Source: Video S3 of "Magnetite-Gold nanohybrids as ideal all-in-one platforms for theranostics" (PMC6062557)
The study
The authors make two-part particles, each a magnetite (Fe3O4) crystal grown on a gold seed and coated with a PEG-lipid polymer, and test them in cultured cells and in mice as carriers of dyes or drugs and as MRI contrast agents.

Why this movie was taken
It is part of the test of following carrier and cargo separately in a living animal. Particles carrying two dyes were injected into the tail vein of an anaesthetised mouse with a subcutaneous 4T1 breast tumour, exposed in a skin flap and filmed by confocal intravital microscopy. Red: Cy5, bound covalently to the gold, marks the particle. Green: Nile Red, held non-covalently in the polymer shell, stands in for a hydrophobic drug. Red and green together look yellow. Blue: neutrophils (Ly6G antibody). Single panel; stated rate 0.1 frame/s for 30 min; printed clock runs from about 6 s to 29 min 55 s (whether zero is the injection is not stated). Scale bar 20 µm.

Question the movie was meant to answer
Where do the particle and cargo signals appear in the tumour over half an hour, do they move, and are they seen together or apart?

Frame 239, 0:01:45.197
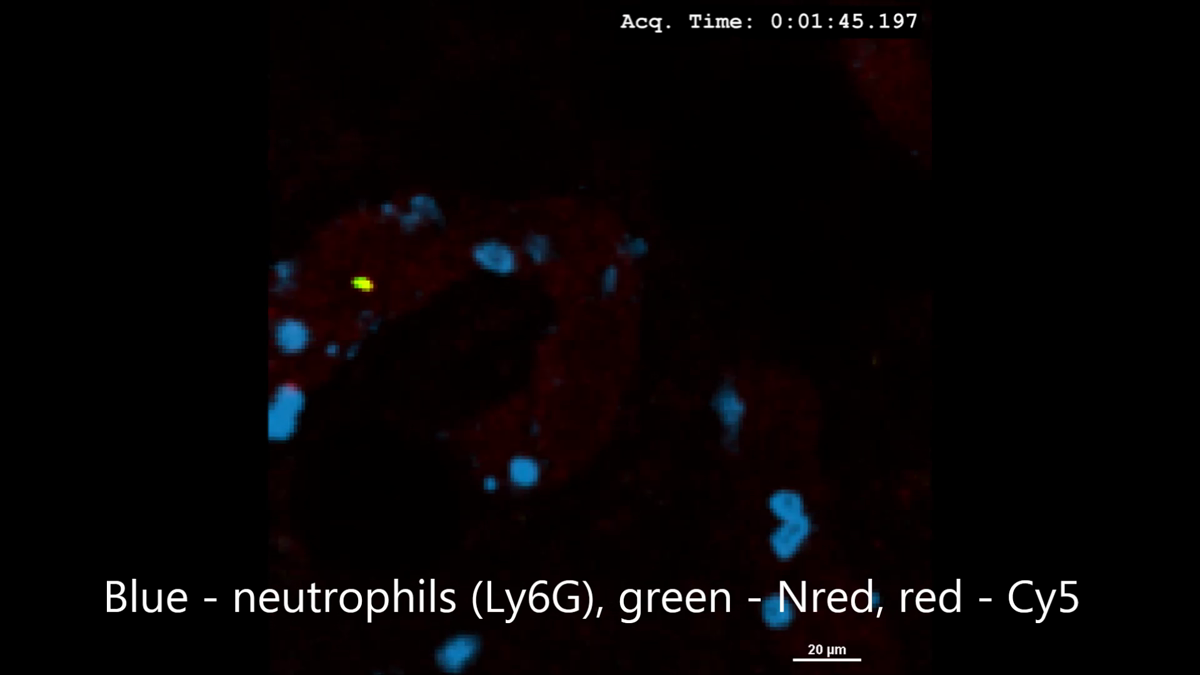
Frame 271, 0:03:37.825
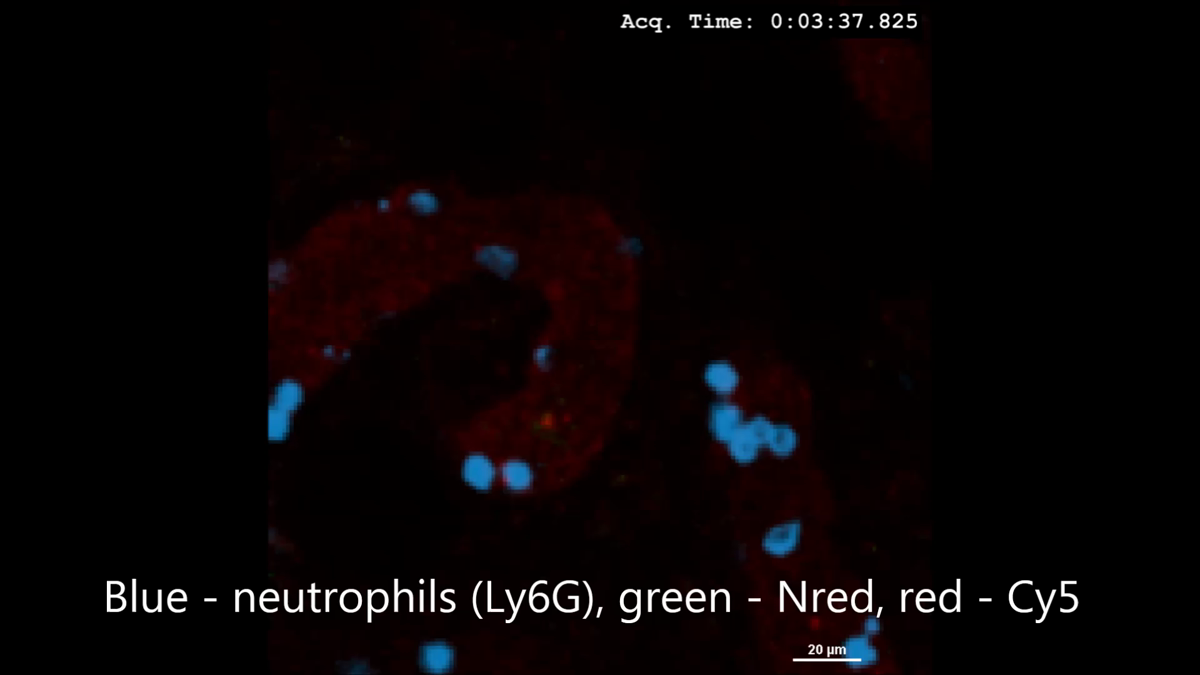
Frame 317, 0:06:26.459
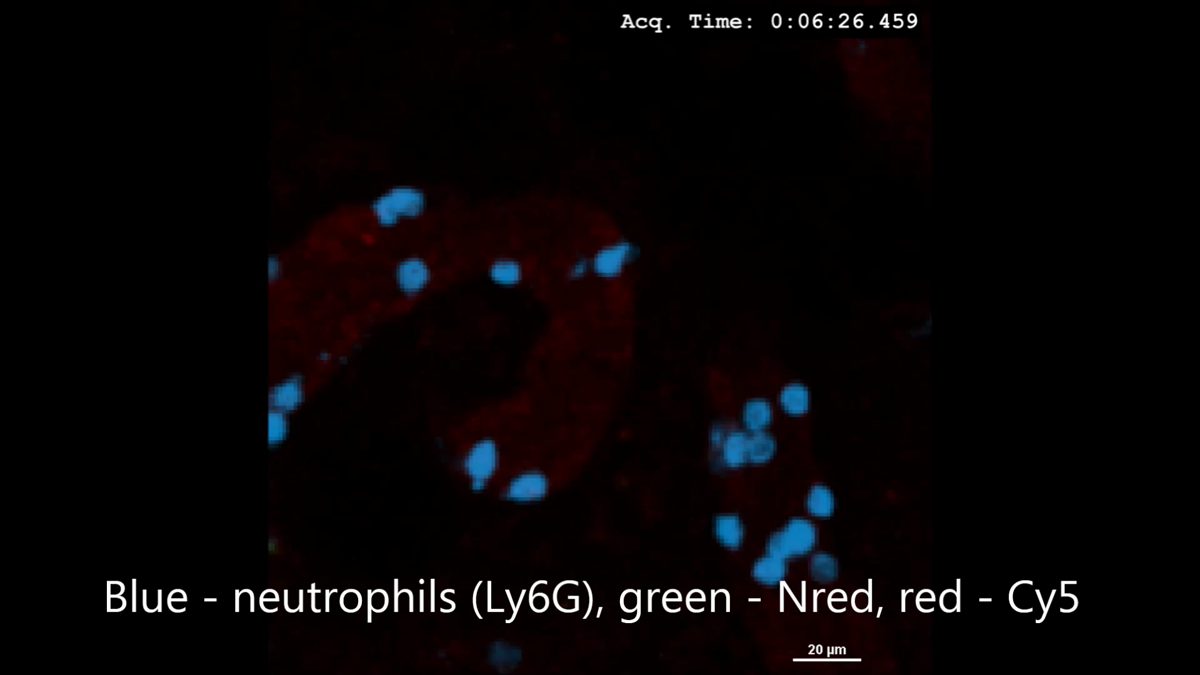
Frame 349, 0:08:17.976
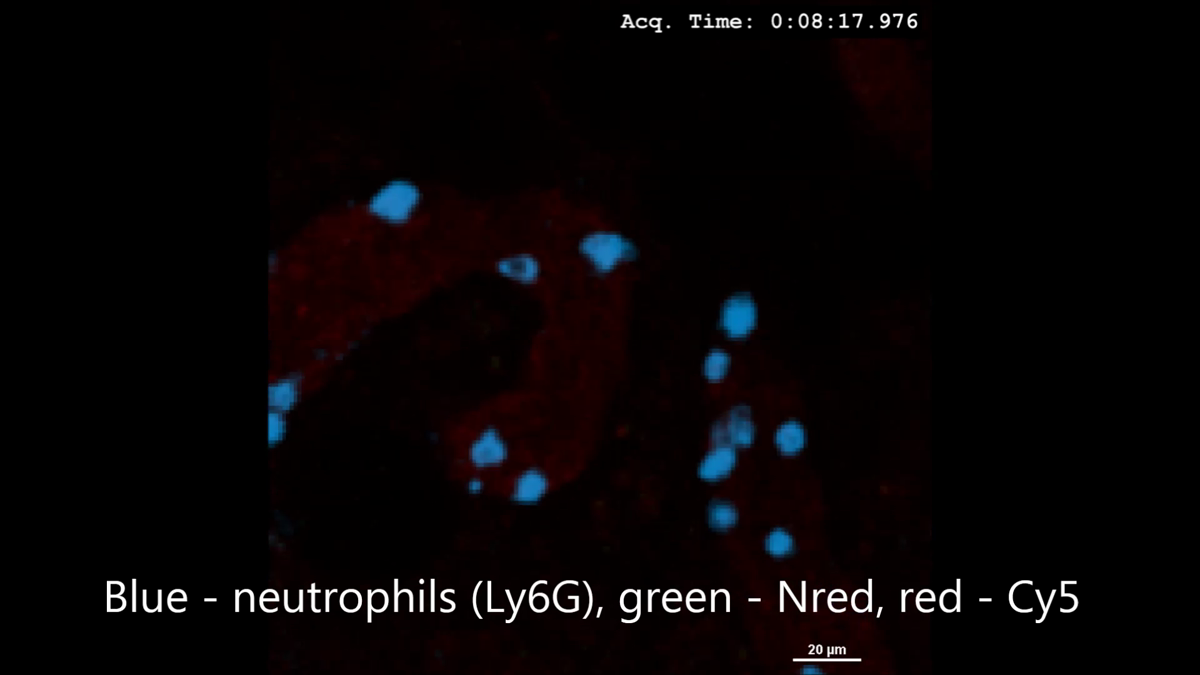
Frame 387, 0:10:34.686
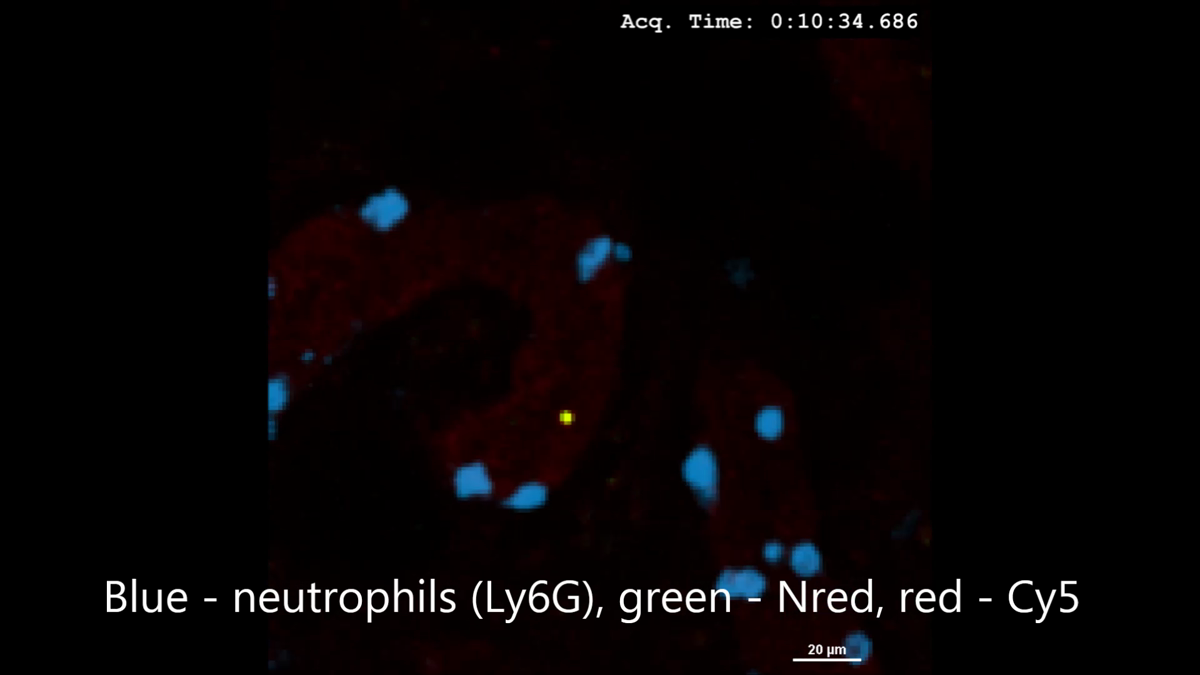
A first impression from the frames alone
Circulating particle spots shift from dual-dye to Cy5-only, which bleaching inside the field does not easily explain. Seen: strong lumenal spots carry both dyes at 1:45, 10:34 and 10:58. At 15:54 the spot is mostly Cy5 with some Nile Red. The bright spots at 20:10, 21:09, 25:32 and 29:01 show Cy5 without evident Nile Red, and the last dual-dye spot noted is at 19:53. Most spots are gone by the next view, so they probably arrive from blood outside the illuminated field and spend too little time in it to bleach. The summary's bleaching explanation is therefore weaker for these spots than for fixed material. Established: Nile Red is held only non-covalently and can exchange into lipoproteins or membranes. Inference: cargo may be leaving the carrier in the blood before any extravasation. Against this, Cy5-only spots also occur early (3:25, 5:55), and the numbers are small.

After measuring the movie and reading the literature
Two-colour particle clumps do not clearly lose cargo
Bright clumps passing through tumour vessels in one filmed mouse come with and without visible cargo dye from the first minutes (17 of 71 with strong cargo signal), and although the last 9 carry none, that is too few to show that circulating clumps lose cargo over half an hour.

The question is whether particle clumps in tumour blood lose their cargo dye (Nile Red, green) while keeping their particle label (Cy5, red). The tests that would settle it, raw unclipped channels and timed blood from an unimaged mouse, cannot be run here. What can be done is to count.

The spots are real and compact, and 68 of 71 are not seen at the same place in an adjacent kept view. Vessels are dark at 6 s and fill with Cy5 by about 1.5 min, so dye arrival lies within the movie.

Of 71 strong detections, 17 are dual. The proportions over time are 3/9, 2/12, 6/23, 4/12, 2/6, 0/4, 0/5. Cy5-only spots are therefore the majority from the start, not a late state: 13 of 21 in the first five minutes have no green. Before and after 20 minutes the dual count is 17/62 against 0/9, p = 0.10; with the choice of cut allowed for, p = 0.30.

Some measurements lean the reader's way. Any green gives 23/62 against 0/9, p = 0.027, or 0.115 corrected. At their Cy5 brightness two of the nine late spots should have been dual; the chance of none is 0.065. Merging possible repeats gives p = 0.098, or 0.043 with a loose rule that also joins differently coloured spots. A late change is possible but not shown.

The mechanism is untested: no circulating clump was followed from yellow to red. Gradual loss predicts that surviving dual spots fade. The 17 do not (rho +0.19), though clipping blunts this, and one is strong at 19:55. In Video S4 a single wall-bound aggregate loses green faster than red within about two minutes, with a green halo, reported by the authors as release. That is a different state from flowing clumps.

The reader is right that bleaching in the field does not fit transient spots. That does not establish release in blood: faster clearance of cargo-rich clumps, drift and falling signal (lumen haze drops about threefold or more), and few late spots remain.

The paper says only aggregates look double positive, and Fig. 7a shows clear dual spots beside one with little green. My count adds that very bright spots before 12 minutes split evenly, 11 Cy5-only and 11 dual; unequal loading is an inference. The nearest outside work that I opened finds slow loss in flowing blood and faster loss once trapped.

Conclusion: two kinds of spot are seen in both two-dye movies and partly reported. The shift, and cargo loss in circulation, are not demonstrated.

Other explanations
1. Nile Red leaves circulating clumps (first reader's inference), about 15%. Seen for: 0/9 dual late; in S4 a wall-bound aggregate goes from dG 223 to 25 and red from 154 to 52 between about 182 and 268 s, with a green halo. Against: 13 of 21 strong detections without green in the first 5 min; no fading in 17 dual detections; strong dual spot at 19:55. Fast loss by a subset is not excluded. No clump was followed through a colour change in the lumen, so this is untested.
2. Faster clearance of dual clumps, about 15%. Dual per 5 min 5, 6, 4, 2, 0, 0 v non-dual 16, 17, 8, 4, 4, 5; not significant by the main tests.
3. Bleaching in the field, under 3%: 68 of 71 are not detected at the same place in an adjacent kept view. The reader's point on bleaching holds.
4. Falling Nile Red excitation, detection or focus, about 5%. Dim yellow-green static tissue spots persist to frame 701 but may be autofluorescence. Neutrophil G is steady at 116 to 112, a different channel. Against: lumen Cy5 haze falls 20.9 to 7.6 and 26.8 to 4.7 with drift, so focus or concentration changed. Not separable here.
5. Motion between sequential scans: predicts green-only spots; 0 of 71 found. Scan order not found in the Methods passages.
6. Display thresholds: exaggerate all-or-none green; very likely contributes to all of the above.

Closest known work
Nearest: PMC6062557 (source, opened): same spots; double-positive aggregates beside Cy5 signal. Left as new: only the count (17/71 dual; 11 very bright Cy5-only before 12 min) and an unproven late run of 9.
PMC12020413 (opened): intravital FRET of lipid droplets; slow, size-dependent loss in flowing blood (30 nm ratio 4.6 to 3.5 in 120 min), faster once trapped in clots. Same question and similar flowing/stuck contrast; different carrier and organ.
PMC4968657 (opened): FRET droplets 93% intact in blood at 6 h in healthy mice; bulk imaging, different carrier.
PMC10059031 (opened): labels leave particles at different rates, and cites quick dye exchange from micelles in blood; bulk assays.
PMC10674452 (opened): magnetite-Cy5, PLGA and liposomes in 4T1 tumours by intravital microscopy; no cargo/carrier ratio in passages read.
Search results only: PMC9820361, PMC4355425.

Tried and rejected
Thresholds 60, 80, 110, 150: before/after 20 min dual p = 0.11, 0.10, 0.08, 0.23; any green p = 0.032, 0.027, 0.016, 0.061. Neutrophil-adjacent detections dropped: p = 0.10. Repeats merged at three settings: one Cy5-only spot near (549,278) was counted four times at 7:01-7:29; merging strengthens the trend slightly, and the loosest setting reaches p = 0.043 but joins red-only and dual spots. Late green search: no bright dual spot after frame 541, only dim static tissue spots and a lingering red-orange spot near (566,453). First S4 detection caught title frames; rerun. First script ran out of memory. Green rise in the dark core not used, because neutrophils moved in.

